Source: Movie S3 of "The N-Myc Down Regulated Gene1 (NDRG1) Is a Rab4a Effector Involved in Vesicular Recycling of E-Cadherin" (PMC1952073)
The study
The authors ask what the protein NDRG1, whose reduced expression has been linked to prostate and breast cancer metastasis, does inside cells, and test whether it has a role in membrane trafficking. They use human cell lines, biochemistry and live imaging.

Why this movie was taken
It compares NDRG1 with transferrin, a standard cargo that cells take up and return to the surface. The cells are live human HEK293 cells stably expressing NDRG1 fused to DsRed2 (red). They were serum starved for 1 h, then given Alexa Fluor 488-conjugated transferrin (green, 45 µg/ml) for 60 min to load recycling endosomes. According to the methods, cells were then washed and given excess unlabelled transferrin. Yellow means red and green signals overlap in the image. Single merged panel, spinning-disk confocal, 100x objective, 1 image per second; the file has 38 frames. No clock or scale bar is visible, and the time since washing is not stated.

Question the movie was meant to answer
Where are NDRG1 and the internalised transferrin relative to each other in the cell, and how do the labelled structures behave over time?

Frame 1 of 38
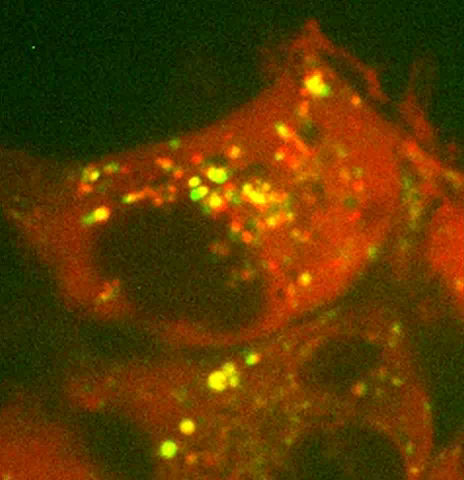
These HEK293 cells are recycling their transferrin receptors. In cells generally, iron-loaded transferrin binds its receptor, enters through clathrin-coated pits and gives up its iron in acidic early endosomes. The receptor, still holding apo-transferrin, then returns to the surface directly or through perinuclear recycling endosomes, in tubules and vesicles moved by microtubule motors. An hour of labelled transferrin fills this whole circuit, and the unlabelled chase should let the label drain without being replaced. The experiment asks whether NDRG1-DsRed2 sits on these carriers and travels with them.

At this moment the central cell holds NDRG1 in two pools: a diffuse one through the cytoplasm, largely absent from the nucleus, and a concentrated one on discrete puncta. Many puncta also carry transferrin, most densely in a cluster beside the nucleus, where a recycling compartment would be expected, with others toward the periphery. The overlap is partial: some puncta are mainly NDRG1, a few mainly transferrin, and one short tubule has transferrin at its tip and NDRG1 along its shaft, perhaps distinct membrane domains. Side-by-side signals could also come from movement between channel exposures. A single frame cannot separate shared membrane from chance proximity; joint movement would be stronger evidence.

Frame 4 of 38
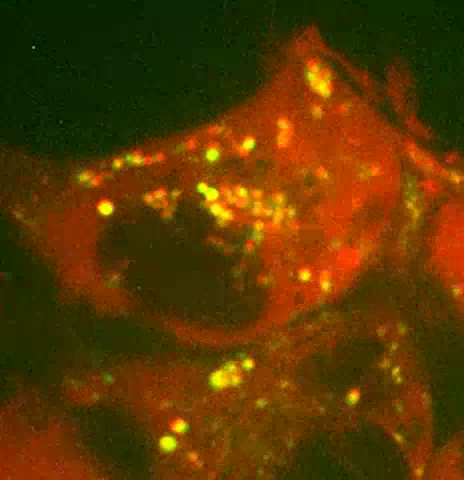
The NDRG1- and transferrin-bearing compartment is remodelling within seconds. Beside the perinuclear cluster, a transferrin-rich body moves steadily toward the nearby cell edge over these 3 s. On the way, an NDRG1-rich tubule appears on its edge-facing side and next seems to link it to a mixed punctum; then the body stands alone and rounded, with a separate double-labelled punctum nearby. Tubule fission would fit, as in sorting endosomes elsewhere, but retraction, loss of focus or a passing carrier cannot be excluded.

Just under the same margin, mixed puncta form a line, probably strung along a microtubule or a beaded tubule. The perinuclear cluster rearranges but persists, while the largest bodies in the cell below barely shift.

Some side-by-side pairs change their offset or merge, so part of the partial overlap may come from movement between channel exposures. Punctate transferrin is already about a tenth dimmer in both cells. Recycling half-times elsewhere run from 2-3 min to 10-15 min (PMC2826298), too slow to explain this, so dye bleaching or focus is likelier than release.

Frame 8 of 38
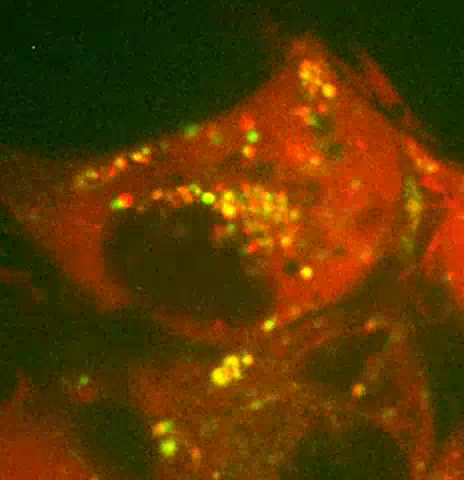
NDRG1 and transferrin are travelling together on the same moving endosomes. The clearest case is a double-labelled body at the far end of the nucleus. Its signals coincide, separate, coincide and separate again as it advances along the nuclear edge toward the perinuclear cluster. Each time, NDRG1 lies ahead in the direction of travel, as expected if one carrier moves in short runs and NDRG1 is imaged slightly after transferrin. This weakens the earlier suggestion that side-by-side signals mark distinct membrane domains.

Between that body and the cluster, a compact group of mixed puncta spreads into a file along the nucleus, probably on a microtubule or a beaded tubule. The transferrin-rich body under the nearby cell margin lengthens, reaches the edge and is replaced by fainter puncta. Fission, loss of focus or delivery to the surface could each explain this, and no burst of release is visible. The main cluster persists despite internal reshuffling, so individual carriers move while the compartment stays in place.

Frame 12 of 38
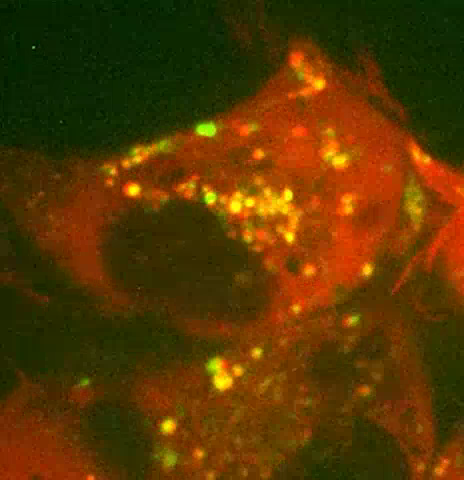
NDRG1 stays on the transferrin-carrying endosomes when they stop. The double-labelled body at the far end of the nucleus makes a short advance, then pauses, and its two signals, apart while it moved, settle into one. A punctum near the opposite cell margin does the same after appearing abruptly. Both support shared membrane, with exposure lag separating the labels during movement. Lag cannot explain everything: a nearly stationary body beside the perinuclear cluster stays transferrin-rich, so NDRG1 loading probably varies among endosomes.

The file of mixed puncta under the cell edge shifts along it toward the cell's apex, as expected for transport on a shared track or a moving beaded tubule. Ahead of it, a transferrin-rich body dims, brightens and elongates. This could be focus change, tethering or fusion with a neighbouring punctum, and such reappearance weakens surface delivery as the reason for the earlier fading.

The perinuclear recycling compartment packs together, its endosomes crowding until one continuous patch makes up about four fifths of its bright area, up from about a third. Inward gathering or tethering would fit, though focus may contribute.

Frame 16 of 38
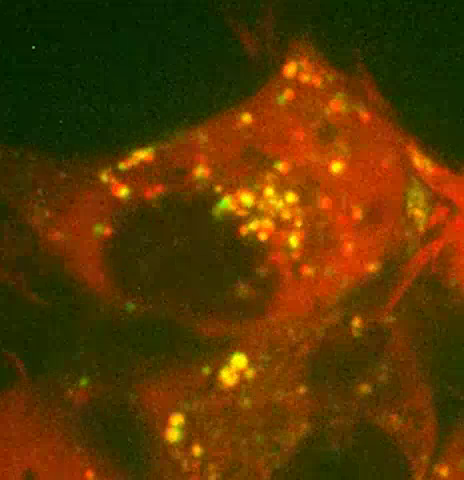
The NDRG1- and transferrin-carrying endosomes are moving in both directions. The double-labelled body at the far end of the nucleus pauses, then slowly backs away from the perinuclear cluster, and NDRG1 now leads on the opposite side from before. A lead that flips with direction is strong evidence for one doubly labelled carrier imaged with an exposure lag. In the cell below, a transferrin-rich body shifts, then settles as double-labelled, so some apparent differences in loading are also motion.

The transferrin-rich body under the cell margin runs back toward the file of mixed puncta and is lost as a separate object at its near end. Docking or fusion would fit, but so would overlap or defocus.

The perinuclear cluster loosens while its transferrin-rich neighbour draws against it, still poor in NDRG1, so loading probably does vary. Mixed puncta also disperse in the outer cytoplasm. Bidirectional runs suggest opposing microtubule motors, probably kinesins and dynein, though neither is labelled here.

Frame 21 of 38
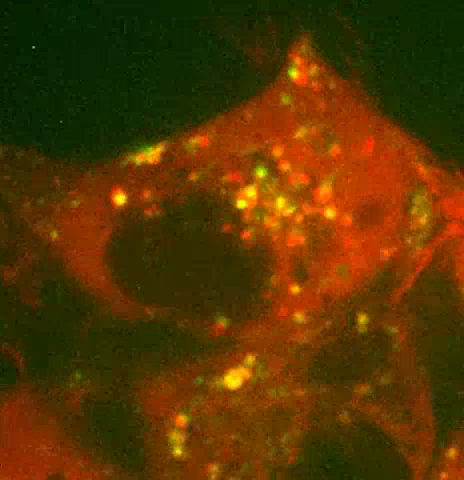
The perinuclear recycling compartment stays loosened into separate NDRG1- and transferrin-carrying endosomes over these 5 s, without spreading further, although a few carriers lie farther out in the cytoplasm. Its transferrin dims by about a third and its NDRG1 by only about a tenth, so the sparser look owes much to fading label. Bleaching, loss of focus or carriers leaving the plane could each contribute, while release by recycling alone is expected to take minutes. A transferrin-rich body, probably the one noted earlier at the cluster's nuclear edge, reappears on its outer side, still poor in NDRG1 after apparently overlapping mixed puncta on the way.

Between the cluster and the margin, a carrier drifts to the cell edge and then turns toward the apex. NDRG1 again switches sides with direction, so exposure lag on a shared carrier still fits. The body at the far end of the nucleus has nearly stopped, and its labels largely coincide.

In the cell below, two large double-labelled bodies that already touch draw closer, and their outlines run together for the last 2-3 s. This could be homotypic fusion, but tethering or overlap would look alike. These bodies are therefore less static than they first seemed.

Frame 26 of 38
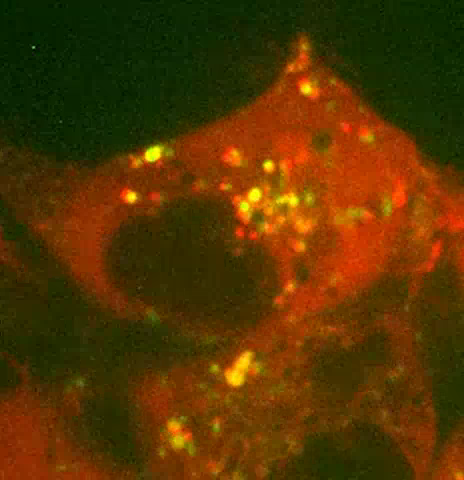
The recycling endosomes keep exchanging position, with membrane coming together at one site and stretching out at another. Under the cell margin, the drawn-out file of mixed puncta gives way within 1 s to a bright, round body, which then stands out as the file shortens. Transferrin summed over this site rises by about a fifth in the first 2 s while NDRG1 falls, so merging of the puncta already visible is not enough: a transferrin-rich endosome probably also arrives or comes into focus. The body is most transferrin-rich after 2 s, then its labels largely coincide, a swing that motion between exposures could produce.

At the perinuclear cluster, the transferrin-rich body edges along the outer side, stretches abruptly, and 1 s later leaves only a mixed punctum and a fainter transferrin-bearing one. A fast run, tubulation with fission, or loss of focus could explain this. Mixed puncta on the cluster's outer flank also string out toward the cytoplasm, bunch, then elongate, probably under motor pulling.

In the cell below, the paired bodies stay joined for all 5 s yet remain lobed, so lasting tethering or incomplete fusion now fits better than brief overlap. The perinuclear compartment remains loaded with both NDRG1 and transferrin.

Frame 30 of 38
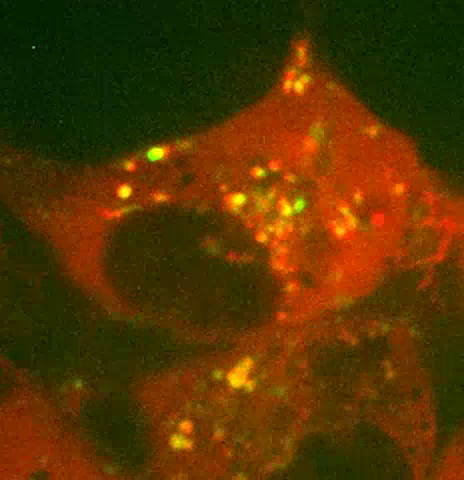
NDRG1 and transferrin run outward together here, most clearly on one mixed carrier leaving the cluster's outer side for the cell margin. NDRG1 leads, the gap between labels widens by the third second, and the carrier then appears to draw up beside the large marginal body, though identity over the last step is uncertain. A widening gap fits acceleration with exposure lag, but separating domains cannot be excluded. The body at the far end of the nucleus again brings its labels together as it settles, while below it a thin streak with NDRG1 leading could be a fast carrier or a tubule.

On the cluster's outer flank, a dim transferrin-bearing body brightens abruptly almost in place, still poor in NDRG1. Refocusing is likely, so the earlier disappearance there need not have been fission. Other mixed puncta extend along the nuclear edge and group at the cell's apex. The marginal body stays compact and carries both labels throughout; its slightly transferrin-rich look swings up and down from second to second in a near-saturated signal, so it is not evidence of changed loading.

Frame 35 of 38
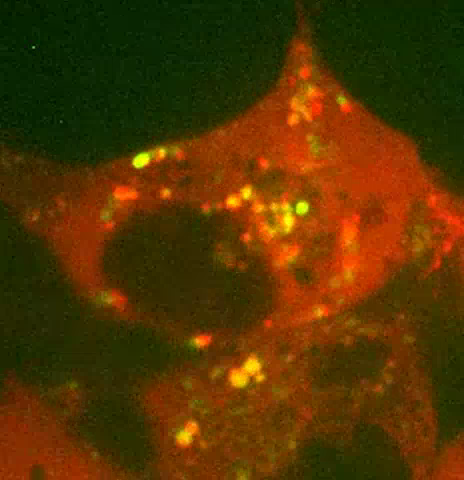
The transferrin- and NDRG1-bearing endosomes keep tubulating and reversing direction. The marginal body edges away from the apex, drawing out a tail of mixed puncta that becomes a nearly continuous line, then separates into beads. A pulled tubule breaking up would fit, but puncta spreading along one track could look alike.

The body at the far end of the nucleus pauses, then apparently runs outward and back within 2 s. Its transferrin finally lies near where NDRG1 was 1 s earlier, as expected from exposure lag on a reversing carrier. A carrier beside the apex repeats this pattern, while other mixed puncta string out from the apex and regroup deeper in the cell.

At the perinuclear cluster, the transferrin-rich body blurs and returns in place, strengthening the refocusing explanation. As it sharpens, a weak NDRG1 signal rises above the surrounding cytoplasm, still below that of neighbouring endosomes. Its NDRG1 loading therefore looks low rather than absent, although this too may vary with focus. In the cell below, the joined bodies remain two distinct lobes, favouring tethering over completed fusion.

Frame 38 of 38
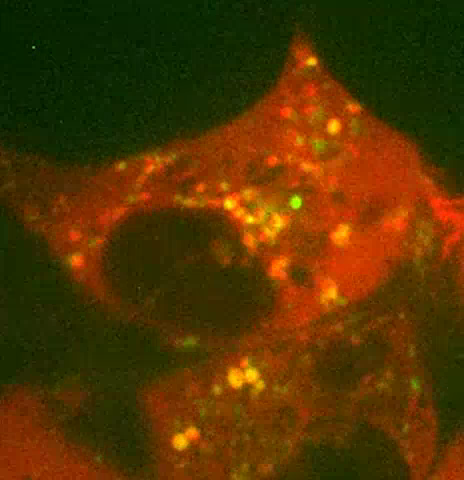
The system ends still exchanging carriers around a lasting perinuclear compartment, with NDRG1 and transferrin travelling on many of the same endosomes. The double-labelled body at the far end of the nucleus, if tracked correctly, leaves on a sustained 3 s run around the nucleus, away from the cluster and toward the cell edge, at a near-constant pace of about two of its diameters per second, as expected of motor transport. Beside the apex, a split pair pauses and its labels merge near where NDRG1 had been. Along the nuclear edge facing the cell below, another carrier's NDRG1 lead reverses before it fades. All fit shared membrane imaged with an exposure lag.

The marginal transferrin-rich body vanishes within 1 s, leaving fine mixed strands; tubulation, departure or loss of focus could explain this, and no release at the surface is visible. A thin mixed line now reaches from the cluster along the nucleus, while an elongated structure in the outer cytoplasm compacts.

One perinuclear body ends with almost no NDRG1 above the cytoplasm, so loading probably varies. Punctate transferrin has by now roughly halved in both cells, while punctate NDRG1 fell by a fifth or less. Recycling half-times elsewhere are 2-3 min by the fast route and 10-15 min by the slow one (PMC2826298), so recycling alone is too slow; bleaching probably contributes, with focus. Co-transport places NDRG1 on recycling endosomes, but does not show that it drives them.

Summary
HEK293 cells keep internalised transferrin on moving endosomes that exchange around a lasting perinuclear compartment. NDRG1 occupies a diffuse cytoplasmic pool and puncta, about half of which also carry a distinct transferrin punctum in a single image. A body at the far end of the nucleus carried both labels toward the cluster (about 4-9 s), paused (by 11 s), backed away (by 15 s) and probably ran off toward the cell edge (34-37 s). Its labels separated during movement and realigned at rest; NDRG1's lead flipped with direction, as expected if one carrier is imaged with a lag between exposures.

The perinuclear cluster packed together (by 11 s), loosened into separate endosomes (by 15 s) and persisted. Under the cell margin, a bright transferrin-rich body appeared as a file of mixed puncta shortened (21-25 s), drew out a tail that separated into beads (30-34 s), then disappeared, leaving fine strands (36-37 s). Opposing microtubule motors probably drive these movements, though neither motors nor tracks are labelled. Punctate transferrin roughly halved in 37 s, much more than NDRG1. Recycling half-times elsewhere are minutes (PMC2826298), so bleaching and focus probably contribute; no release at the surface was seen.

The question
NDRG1 and internalised transferrin share many endosomes, both in the perinuclear cluster and toward the cell edge, and these endosomes pause, reverse and regroup within seconds. Frames 8, 12 and 16 give the clearest single cases: the labels travel together, realign when carriers stop, and change lead with direction. The whole central cell agrees: in every testable frame, the NDRG1 pattern matches transferrin 1 s later better than transferrin 1 s earlier, so the two move together with NDRG1 recorded slightly after transferrin. Roughly 30-70% of NDRG1 puncta have a transferrin partner at any moment, depending on frame and threshold, about four to ten times chance. Overlap is incomplete; frames 30 and 38 show a transferrin-rich body poor in NDRG1.

The movie answers location and behaviour clearly for individual carriers and supports partial sharing overall, but motion between exposures, fading transferrin and saturated signals prevent an exact overlap. It does not show that NDRG1 drives recycling, and the loading protocol, more than the images, identifies these as recycling endosomes.

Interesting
1. A transferrin-rich body beside the cluster carries little NDRG1 while nearly stationary (28-37 s): a weak signal rises at about 33-36 s and is almost gone at 37 s. NDRG1 may join only certain endosomes or stages. I am fairly confident that its loading is low, less so that the rise is real or that it is the same body as earlier. Simultaneous two-channel imaging with Rab4, Rab5 or Rab11 markers would test this.

2. The marginal endosomes condense, then draw out into beads (about 21-34 s). This could be a fusion and tubule-fission cycle, but transferrin at the site rises as the body forms, so arrival or refocusing of another endosome is likely, and confidence in fusion is low. Fast volumetric super-resolution imaging with labelled microtubules, or photoactivating one end to test membrane continuity, would distinguish them.

3. Two large double-labelled bodies in the cell below are in contact by about 7 s, overlap most at 18-20 s, and are two clear lobes again by 35-37 s. This favours tethering over fusion; their contact is clear, its nature is not. They might also be late endosomes or lysosomes retaining label, or affected by DsRed2 aggregation. Photobleaching one lobe, LysoTracker, and a monomeric NDRG1 tag or antibody against endogenous NDRG1 would test these.

